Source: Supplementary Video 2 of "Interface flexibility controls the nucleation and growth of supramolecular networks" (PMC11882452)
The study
The authors build three-armed DNA tiles (three-point stars, 3PS) that bind one another through weak blunt-end base stacking at the arm tips. They vary arm length (short, 2 helical turns; long, 2.5 turns) and the terminal bases (TATA, GCTA or GCGC, from weakest to strongest stacking), and test how arm flexibility and binding strength affect assembly on a surface.

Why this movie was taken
It is one of six high-speed atomic force microscopy recordings, one per tile design. This one is the long tile with GCGC ends. There are no cells and no fluorescence: purified DNA (about 3.8 nM for long tiles) in magnesium acetate buffer is injected over mica and imaged immediately, with more tiles able to adsorb from solution. Colour is height: dark is background (0 nm), bright is DNA (about 2 nm). Single panel; no clock or scale bar is visible in the frames supplied. The stated imaging rate is about 0.4 frames per second (256 lines at 100 Hz); many frames in the file are duplicates, so playback frames are not a reliable clock.

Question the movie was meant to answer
How do long GCGC tiles arrange themselves on the surface over time after injection?

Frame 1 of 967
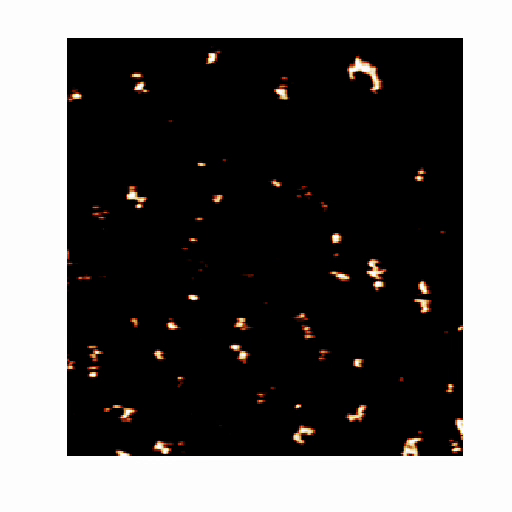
The parts here are three-armed DNA tiles whose arms end in blunt double helices that can stack on the ends of other tiles. In closely related three-point-star tiles, each arm carries more than one helix, and two arms bond only when their helices line up in parallel (PMC11533158). An arm that splays therefore counts as unavailable, so flexibility can lower the number of bonds a tile makes as well as bend its angles. Magnesium ions bridge the negatively charged DNA and mica, ideally holding tiles flat but loosely enough to slide, rotate and leave. One stacking contact is weak and reversible, so a tile becomes stable mainly when several arms are engaged. With arms about 120° apart, the favoured closed unit should be a six-tile ring that can extend into a honeycomb. This design pairs the long, 2.5-turn arm with GCGC, the strongest-stacking end.

At this point adsorption has only begun, and DNA covers roughly 2% of the mica. Most of it sits as small, separate patches, probably single tiles or pairs. Many appear as broken streaks one or a few scan lines tall, as expected if tiles move or detach while the tip passes. A few larger, curved pieces, including a long arc, are probably several tiles already stacked into open chains. I see no clearly closed ring and no lattice.

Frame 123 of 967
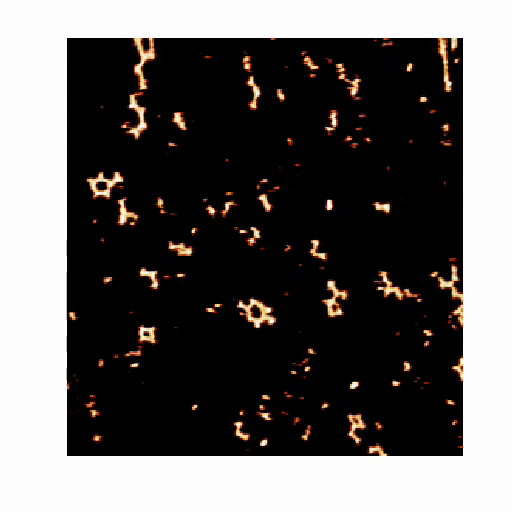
Tiles are now linking faster than they are lost, and some chains have closed on themselves. DNA coverage has roughly doubled, and small clusters have grown into bent, branched chains. Closed loops turn up sporadically from early on, and by now several rings coexist with open chains and still-flickering single tiles.

The rings are not all the same size: one is a small four-cornered square, while two larger ones look five- or six-sided. Short spikes point outward from the corners, as expected if each tile spends two arms on the ring and leaves its third free to stack on a newcomer. Squares need arms about 90° apart inside the ring, so the long arms or their junctions are probably bending well away from 120°. Closure removes loose ends, so a ring should outlast a chain of equal size. One early small square toward the right fits this: it stays closed through five successive images although the pieces around it are replaced and it shifts on the mica. Most other early rings are gone within a few images. The stretched pieces along the top edge are probably scan distortion, not long chains. No honeycomb has formed.

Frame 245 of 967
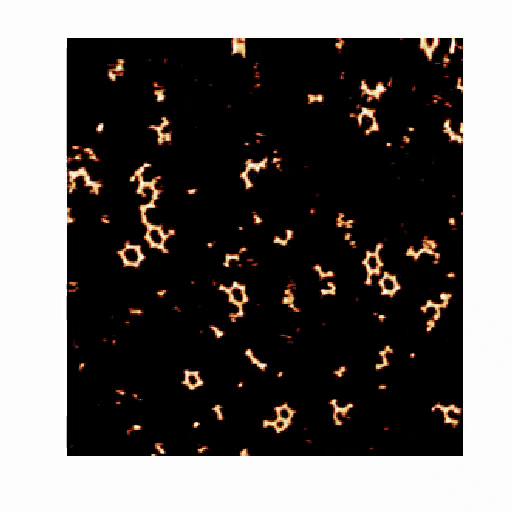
The tiles are shifting from short-lived fragments into larger pieces held together by rings, and this is where closure seems to pay off. Two isolated rings show it best: a five- or six-sided ring right of centre and a smaller one toward the bottom stay closed at almost the same places in every image of the second half of this stretch, at least about 80 seconds at the stated imaging rate, while chains and single tiles around them come and go.

Closure is not permanent, though. The ring at the foot of the long chain at left opens and recloses several times, while its chain joins a branched network reaching the left edge and then loses that link. Bonds therefore still break despite the GCGC ends, and an earlier two-ring piece also opened into an arc. A ring pulled on by a changing chain may open more easily than a free one, but local mica binding could also explain the difference.

Most isolated rings now look five- or six-sided, perhaps because squares strain the arms. Near the bottom, one ring repeatedly gains and loses a smaller fused neighbour, probably by recruiting tiles through its free outer arms. The unequal rings do not yet make a honeycomb.

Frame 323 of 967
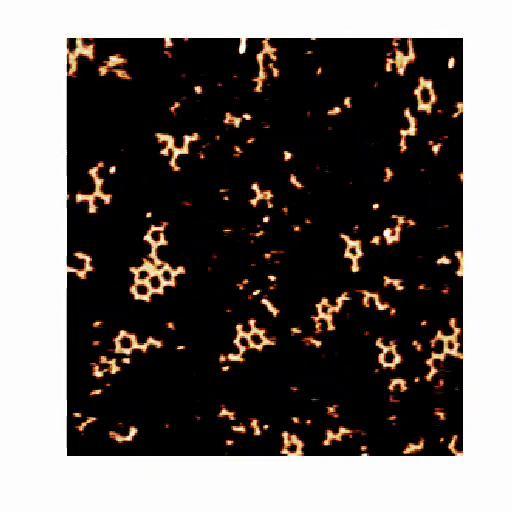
The tiles are now beginning to fuse rings into compact patches, and they get there by making, losing and remaking contacts. At left, the lone six-sided ring stays closed through most of this stretch, while the chain beside it keeps opening and closing its own rings. The chain links to the lone ring, separates, and links again, so that two or three side-sharing rings are present before the end. Here at least, part of the patch forms by a chain docking onto a ready-made ring and closing against it. In the last image the group holds about four side-sharing rings, with another on a stalk above.

That last image follows a jump of the whole field, just after tall material brightened at upper right, and more DNA is present after it. An unrecorded interval is likely, so the final ring could have been added more slowly than it seems.

Closure itself is reversible: the central ring gives way to an open, branched piece, and it is a fused pair after the jump. The small neighbour on the bottom ring was soon gone and briefly returned. GCGC stacking thus still permits rearrangement. Tiles at a shared corner engage all three arms, which probably favours compact patches over chains, but no extended honeycomb has formed.

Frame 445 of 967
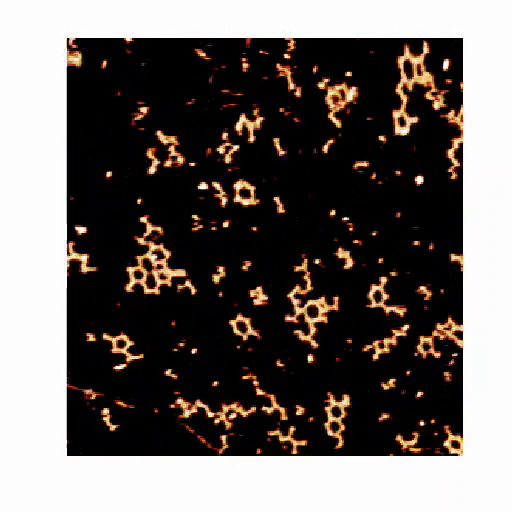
The tiles keep one well-connected patch in place while smaller assemblies form and come apart, but even its core is remade rather than fixed. At left, side-sharing rings persist in most images, then the middle of the patch opens while it is linked to the ring below. For a few images only two separated rings, and once only one, remain closed, joined by open strands. The missing rings then close again at nearly the same positions. Probably, tiles whose inner stacks break stay tethered by another arm, so the old ring can re-form before they escape. The upper edge changes more often: a stalked ring is lost, rings close directly against the core, and they open into a branched chain. The ring below grows into a fused pair, links to the patch and separates again. The patch ends with roughly five small, unequal rings.

Smaller pieces fare worse. The central fused pair soon opens, a three-ring column near the top appears and is gone from that place later, and a compact patch right of centre is reduced to one ring with branches. Squares still form, one upper left lasting at least two views, so arm bending remains accessible. No extended honeycomb has appeared.

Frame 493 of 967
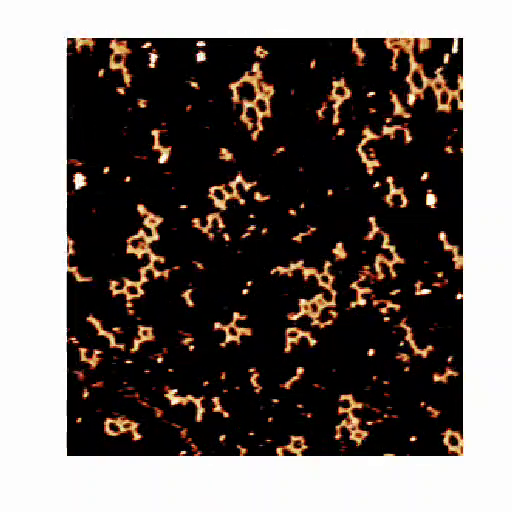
The tiles are redistributing between assemblies: the left patch unravels while other patches form. The patch first holds its side-sharing rings, then loses them over several images, leaving a branched chain with few closed rings. It ends as a stretched string with rings at intervals, so some reclosed after the core opened. Probably, lost edge contacts expose inner tiles, whose GCGC stacks then break in turn; tip disturbance could contribute. The brief opening of this core seen earlier was repaired, whereas this time it is not repaired within the stretch.

Near the top centre, a chain closes a ring and then becomes a compact patch of about three or four unequal rings, one distinctly large. Linked rings also spread along the upper right edge, though drift may bring some into view.

Below centre, a lone ring keeps its place but not its bonds. It begins six-sided, opens midway, recloses as a smaller, five-sided ring, opens once more and closes again, ending with branched outer arms. The tiles can therefore lose a member and close around the gap, which gives flexible arms a simple route between ring sizes. Order remains local, with no extended honeycomb.

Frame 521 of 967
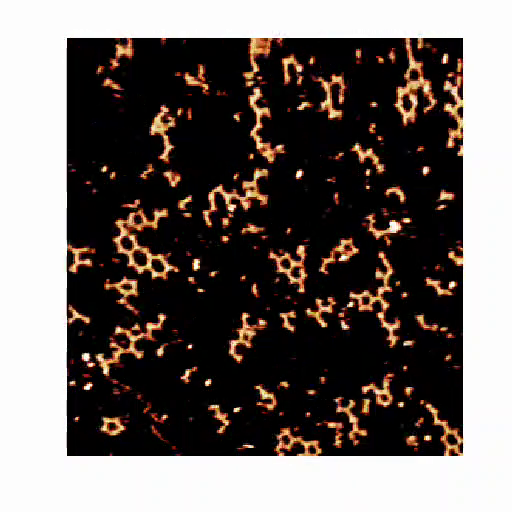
The tiles have reversed the fates of two patches, so loss of closure is not a one-way path. At left, the stretched string regains a clump of rings early, passes through more open, branched forms, and ends as a curved row of about four rings, mostly side-sharing, with another ring close below. Strands that stay near each other on the mica can probably restack once an arm swings into reach. The compact patch near the top centre does the opposite: it loses rings stepwise and ends as a long, mostly open chain. Right of centre, a small fused cluster opens into a branched chain, recloses into separate clusters that join as a column of about five rings, and then divides, leaving a small fused pair above open strands.

The ring below centre opens into a branched chain and does not recover here, while a probably five-sided ring at lower left stays in place almost throughout. Similar rings thus have very different lifetimes, perhaps with local mica binding. GCGC contacts remain reversible, the tiles keep sampling arrangements, and the order stays local.

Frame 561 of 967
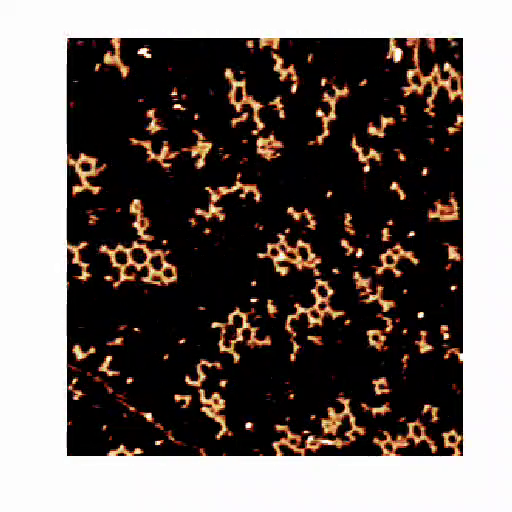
The tiles at left are consolidating: the curved row of rings folds early into a compact patch, which then keeps several side-sharing rings in every view. Partway through, it comes close to a rosette, one ring nearly surrounded by others, and it ends flatter and wider, with about six unequal rings. Tiles in its interior use all three arms, so a broken stack can probably re-form before the tile escapes. The patch's changing outline suggests that exchange and rearrangement continue mainly at its edge, though I can't follow individual tiles.

The fused pair right of centre behaves less steadily, passing through branched chains before ending as a small cluster of rings. Below it, a second cluster of two or three rings forms early, opens partway through, and recloses, growing to about three side-sharing rings with branches by the end. The long top-centre chain breaks into shifting strands, one ending with a ring, and small isolated rings come and go. The tiles thus seem to be drifting toward more side-sharing, but mixed ring sizes still prevent a regular honeycomb, and the left patch's earlier unravelling shows this gain is reversible.

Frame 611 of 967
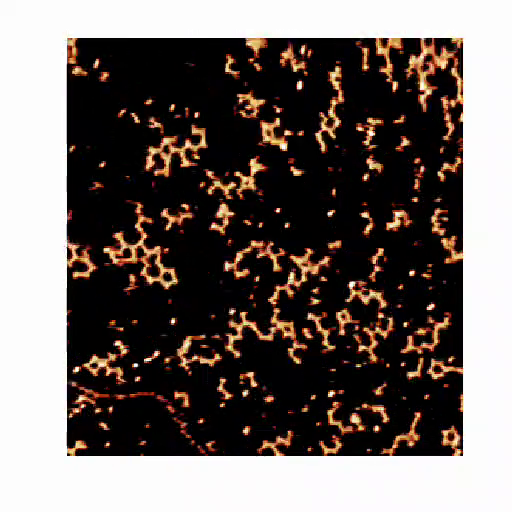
The tiles lose much of the side-sharing they had gained, and the trend toward consolidation I suggested last time does not hold. The left patch opens into branches, links to the chain at the left edge, and briefly becomes a row of several side-sharing rings. It then separates from that chain and ends as a branched strand with about two fused rings at its foot.

In the upper right corner, tiles build the most honeycomb-like patch so far, with several mostly six-sided cells sharing walls, so these arms can adopt near-120° geometry. It lasts a few views, then gives way to stretched strands, though drift and scan distortion at that edge may exaggerate the loss.

Near the centre, a lone, probably five-sided ring keeps its place through several views before disappearing, while networks below it repeatedly reconnect and end as open arcs with small square rings. Probably, GCGC stacks break often enough to undo even good order, while flexible arms let tiles reclose into less regular rings.

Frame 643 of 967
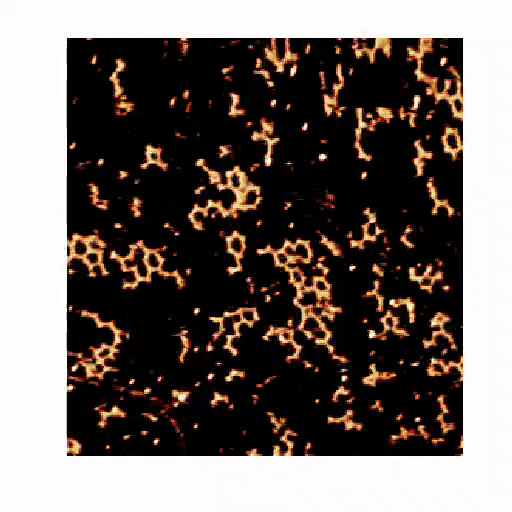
The tiles regain side-sharing in several places at once, so the loss I described last time was a swing rather than a lasting decline. Right of centre, the open arcs and small square rings quickly condense into a patch of several fused five- or six-sided rings. A long chain joins it to a network above, then link and patch partly break up, and tiles finally rebuild a taller column of roughly seven or eight unequal rings. Above it, a ring near the centre becomes the base of a second compact patch, which persists through several views.

At left, the branched strand closes into a row of about four rings, then opens and only partly recloses. Its neighbour at the left edge gains fused rings and keeps them. Neighbouring patches with the same ends thus follow different fates, probably because GCGC stacks break and re-form by chance, with local supply and tip disturbance contributing. Larger patches now recur, but mixed ring sizes still prevent an extended honeycomb.

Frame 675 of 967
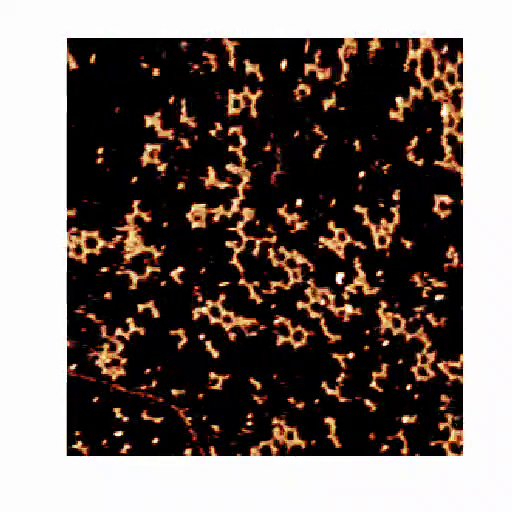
The tiles again trade closure for openness near the centre, while side-sharing grows at the upper right corner. The tall column right of centre first parts into an upper piece and a lower patch of about six fused rings, which then shrinks. Tiles next build a compact, rosette-like patch of about five rings near the column's former top, linked by a strand to the patch above. That patch opens into branches, returns as a longer diagonal network of linked rings, and ends largely as an open chain with a few rings at its lower end. The compact patch I described above it does not last either. Probably, a few broken GCGC stacks free arms to swing, so tethered tiles can reclose in new combinations.

At upper right, tiles go from scattered rings to a patch of mostly six-sided, wall-sharing cells extending down the edge, though drift may have carried some in and the stretched top cells are probably scan distortion. The left-edge patch keeps two or three rings and links to its neighbour before separating again. Honeycomb-like order thus recurs locally, but most assemblies still turn over.

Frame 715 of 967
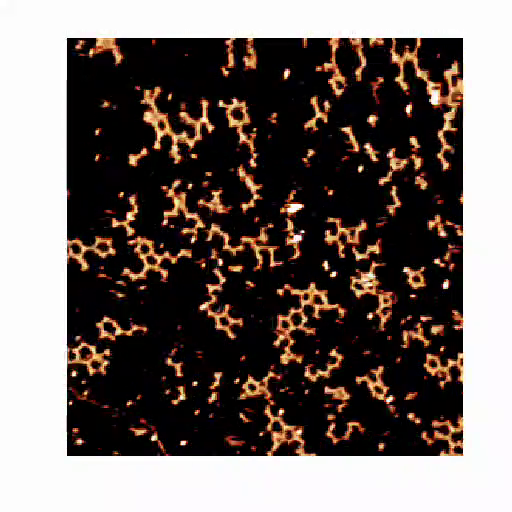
The tiles build longer-range connections and then prune them, passing through a well-ordered moment partway. The left-edge patch and its neighbour join into a network whose long chain reaches toward the centre. The chain is then lost, while the tiles at its left end close into a row of about four or five side-sharing rings. Right of centre, scattered pieces condense into a patch of several wall-sharing, mostly five- or six-sided rings, beside a column of linked rings.

Little of this holds: the left row splits into two fused pairs, the column breaks up, and the patch shrinks to a narrower, partly open cluster. An oversized ring near the centre closes and soon opens, so flexible arms probably tolerate rings above six tiles as well as squares.

The honeycomb-like cells at upper right open into strands, though scan distortion is strong there. Probably, GCGC stacks re-form readily between tethered neighbours, but losing a few linking stacks still divides a network before order can spread.

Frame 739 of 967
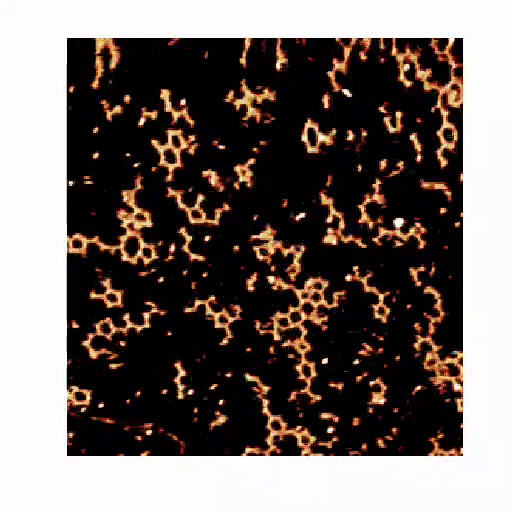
The tiles right of centre now hold a side-sharing core from view to view, where earlier patches there broke up. The narrowed, partly open cluster fills back in early, changes outline repeatedly, and ends with about five fused, mostly five- or six-sided rings and a tail of linked rings below. Probably, enough tiles have all three arms engaged that broken GCGC stacks re-form before their partners drift off, while the edge keeps exchanging.

At upper left, a branched piece condenses more slowly into a compact patch of several wall-sharing rings, then quickly shrinks to a fused pair, with a separate branched piece above. The left row joins, splits and rejoins, ending as one ring chained to an oversized ring with a smaller fused neighbour, so unequal rings remain tolerated.

Between these assemblies and the upper right corner, tiles mostly form short chains and lone rings that are replaced within a view or two. That contrast fits stabilisation by multiple contacts, though local mica binding could contribute. There is still no extended honeycomb.

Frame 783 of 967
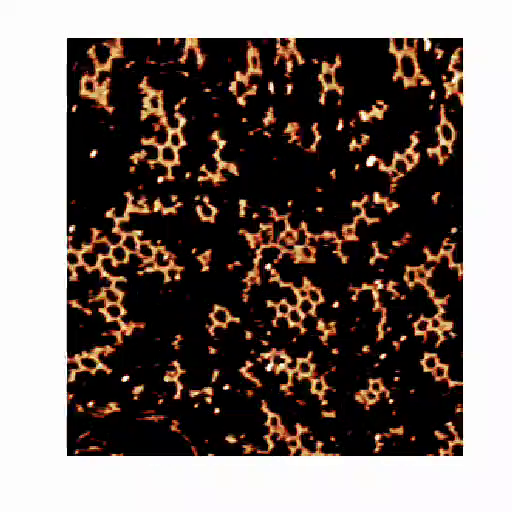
The tiles at left now build the broadest side-sharing network yet in that area, and they do it in steps. The oversized ring is gone early, leaving two or three rings with branches. The strand toward the left edge then closes into a ring, and further rings close and reopen along the right side. Later the ring-bearing column below connects to the patch, and roughly seven or eight mostly five- or six-sided rings follow in a wide branched network. Growth here therefore combines branches closing on themselves with a neighbouring cluster linking in; single tiles probably also fill gaps, but I cannot see them arrive.

At upper left, the fused pair acts as a seed. It survives every view, grows to about four wall-sharing rings with another on a stalk, then sheds the additions and ends as the pair again with a ring above. Right of centre, the core also persists but loses its tail. Both fit my earlier idea that multiple GCGC stacks hold cores while edges exchange, although the pair shows that a small core can last too, perhaps helped by local mica binding. Order is spreading locally, but unequal rings and gaps still interrupt the honeycomb.

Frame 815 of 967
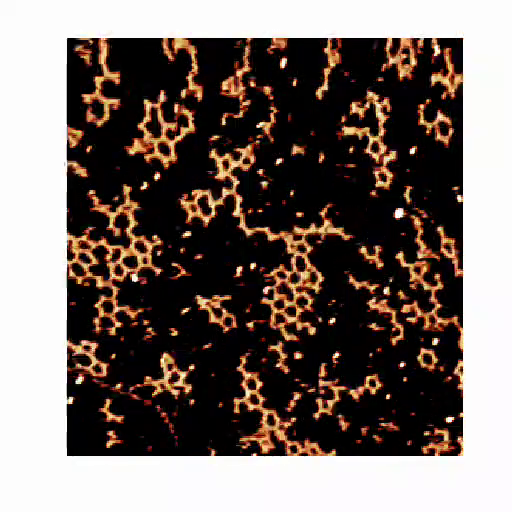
The tiles now keep two large side-sharing networks going at once and rebuild them from within. At left, the broad network survives every view while its branches change, and it tightens from a sprawling outline into a compact patch of roughly eight to ten unequal rings. Right of centre, the core quickly fuses with the network above it into a tall column, loses much of its lower end midway, then fills out again into a comparable patch of mostly five- or six-sided rings. Probably, the many three-armed tiles inside hold position while lost edge tiles are replaced from tethered chains and solution.

A strand from that patch toward upper left appears early, frays midway, and re-forms, ending with two small ring clusters along it. Anchored chains can thus apparently serve as scaffolds for closure, though briefly linking to the upper-left patch did not merge them. The pair there gains rings, then ends with an oversized, irregular loop above a smaller ring, so even this seed remodels. Honeycomb order is widening, but gaps and mixed rings persist.

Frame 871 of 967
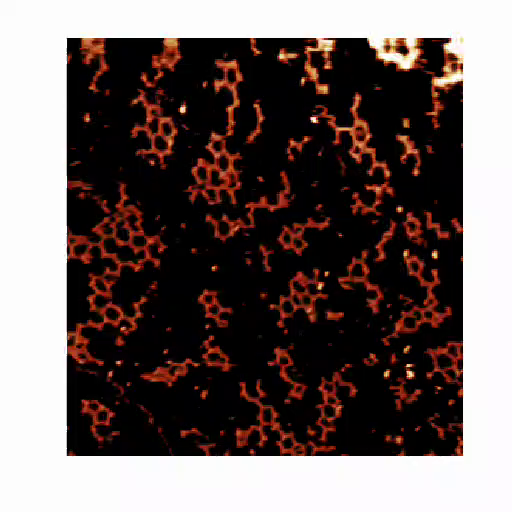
The tiles at left reach their most honeycomb-like arrangement so far, then loosen it. Early on, the network closes its gaps into a compact patch of roughly ten to twelve wall-sharing, mostly five- and six-sided rings. It holds much of this through many images, then opens along its lower and left sides, ending as a looser network linked through a ring-bearing column to the patch at lower left. Mixed rings thus do not rule out a wide ordered patch, although this one is not held.

Right of centre, the tall patch narrows to a long column of linked rings, then divides into a small fused cluster above and a patch of about five unequal rings below, so that core is less secure than I suggested. Probably, the column hung on few GCGC stacks at its waist, where losing one or two can cut it. Nearby, the strand joining the patch to the two small clusters is lost, but those clusters soon condense into a compact patch that ends with roughly six or seven wall-sharing rings. At upper right, an oversized ring edged by smaller ones opens into chains.

The DNA's overall dimming at the end is probably a height offset from the tall signal at upper right, not tile loss.

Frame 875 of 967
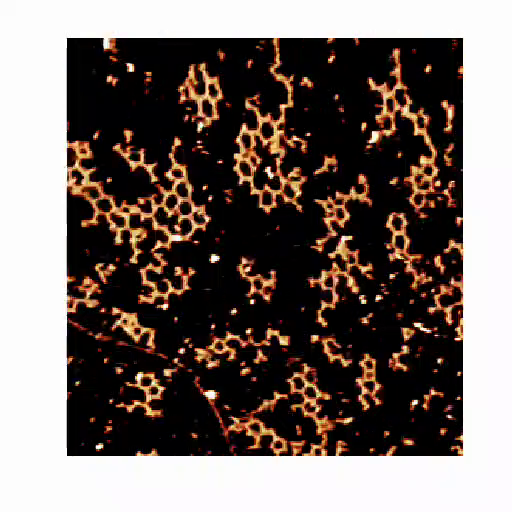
The tiles did not disappear. As I guessed, the dimming was a height offset: the DNA signal fades further, then returns at full strength over recognisable patches once the tall upper-right signal is out of view. The whole field has shifted, so the ring-bearing arm now reaching the left edge may be an existing part of the left network newly exposed. The view may also have been reset, as at the earlier jump, so I can't time the changes.

Allowing for that shift, the tiles have remodelled locally. Near the top centre, the compact patch opens in the middle and joins the ring below it, leaving about seven small rings around a large, irregular gap. Probably some inner GCGC stacks broke while flexible outer arms restacked. At upper right, a curved open strand becomes a cluster of about four rings. Toward the bottom right, by contrast, a short column of rings can be recognised on both sides of the shift, so some small assemblies carry through. Meanwhile, the column below the left network opens and loses its link to the lower-left patch. Core and edge both still exchange.

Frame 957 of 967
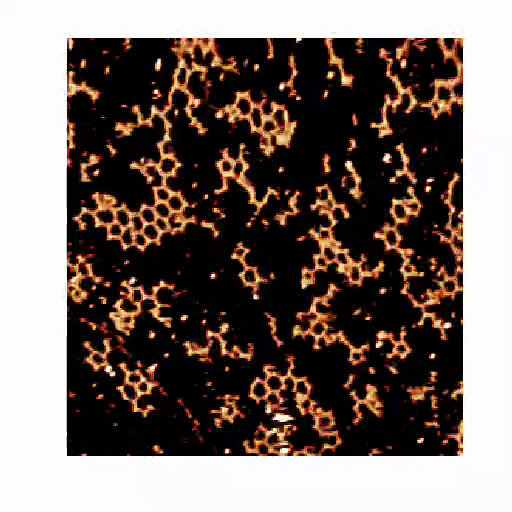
The tiles at left restore a honeycomb-like patch and this time keep it. The network first loses its link to the arm at the left edge and contracts to a core of about eight to ten rings, with a separate cluster of a few rings beside it. That cluster then rejoins the core and rings close in the gap, so the patch widens to about a dozen wall-sharing, mostly six-sided cells. It keeps most of these through the remaining views while branches around it change, ending joined by a chain of rings to a network above. Part of the widening is therefore a merger of ready-made pieces. Probably GCGC stacks break often enough for strained rings to be replaced, while interior tiles with three engaged arms stay put.

Elsewhere the tiles still turn over. The top-centre patch shrinks, regrows around an oversized ring, then divides into a fused cluster and a pair with an open tail. Right of centre, a compact rosette-like clump appears and is soon replaced by branched rings. Order thus widens in one patch without spreading across the surface.

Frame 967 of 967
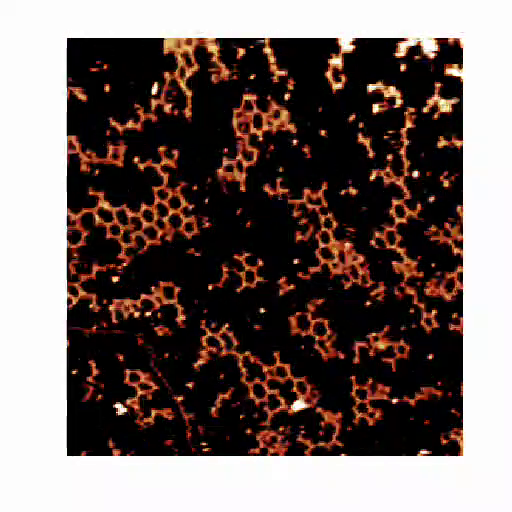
The tiles at left keep their honeycomb-like patch to the end. About a dozen mostly six-sided cells keep sharing walls in every view, while the edge loses its chain to the network above and, by the last view, meets rings at the left edge. This supports the idea that tiles with three engaged arms outlast those at the edge.

Smaller assemblies are still merging and splitting. The two top-centre pieces rejoin early and stay joined as a bent column of rings. Right of centre, the branched rings link to a piece above, separate from it, then condense into a compact patch topped by a column, its lower part less distinct at the end. Near the bottom, a fused patch gains a strand to a ring pair, probably by tethered arms restacking.

The final dimming accompanies tall signal at upper right, so it probably reflects height offset again, not tile loss. Long GCGC tiles thus end as separate, reversible networks with one well-ordered patch, not a continuous lattice.

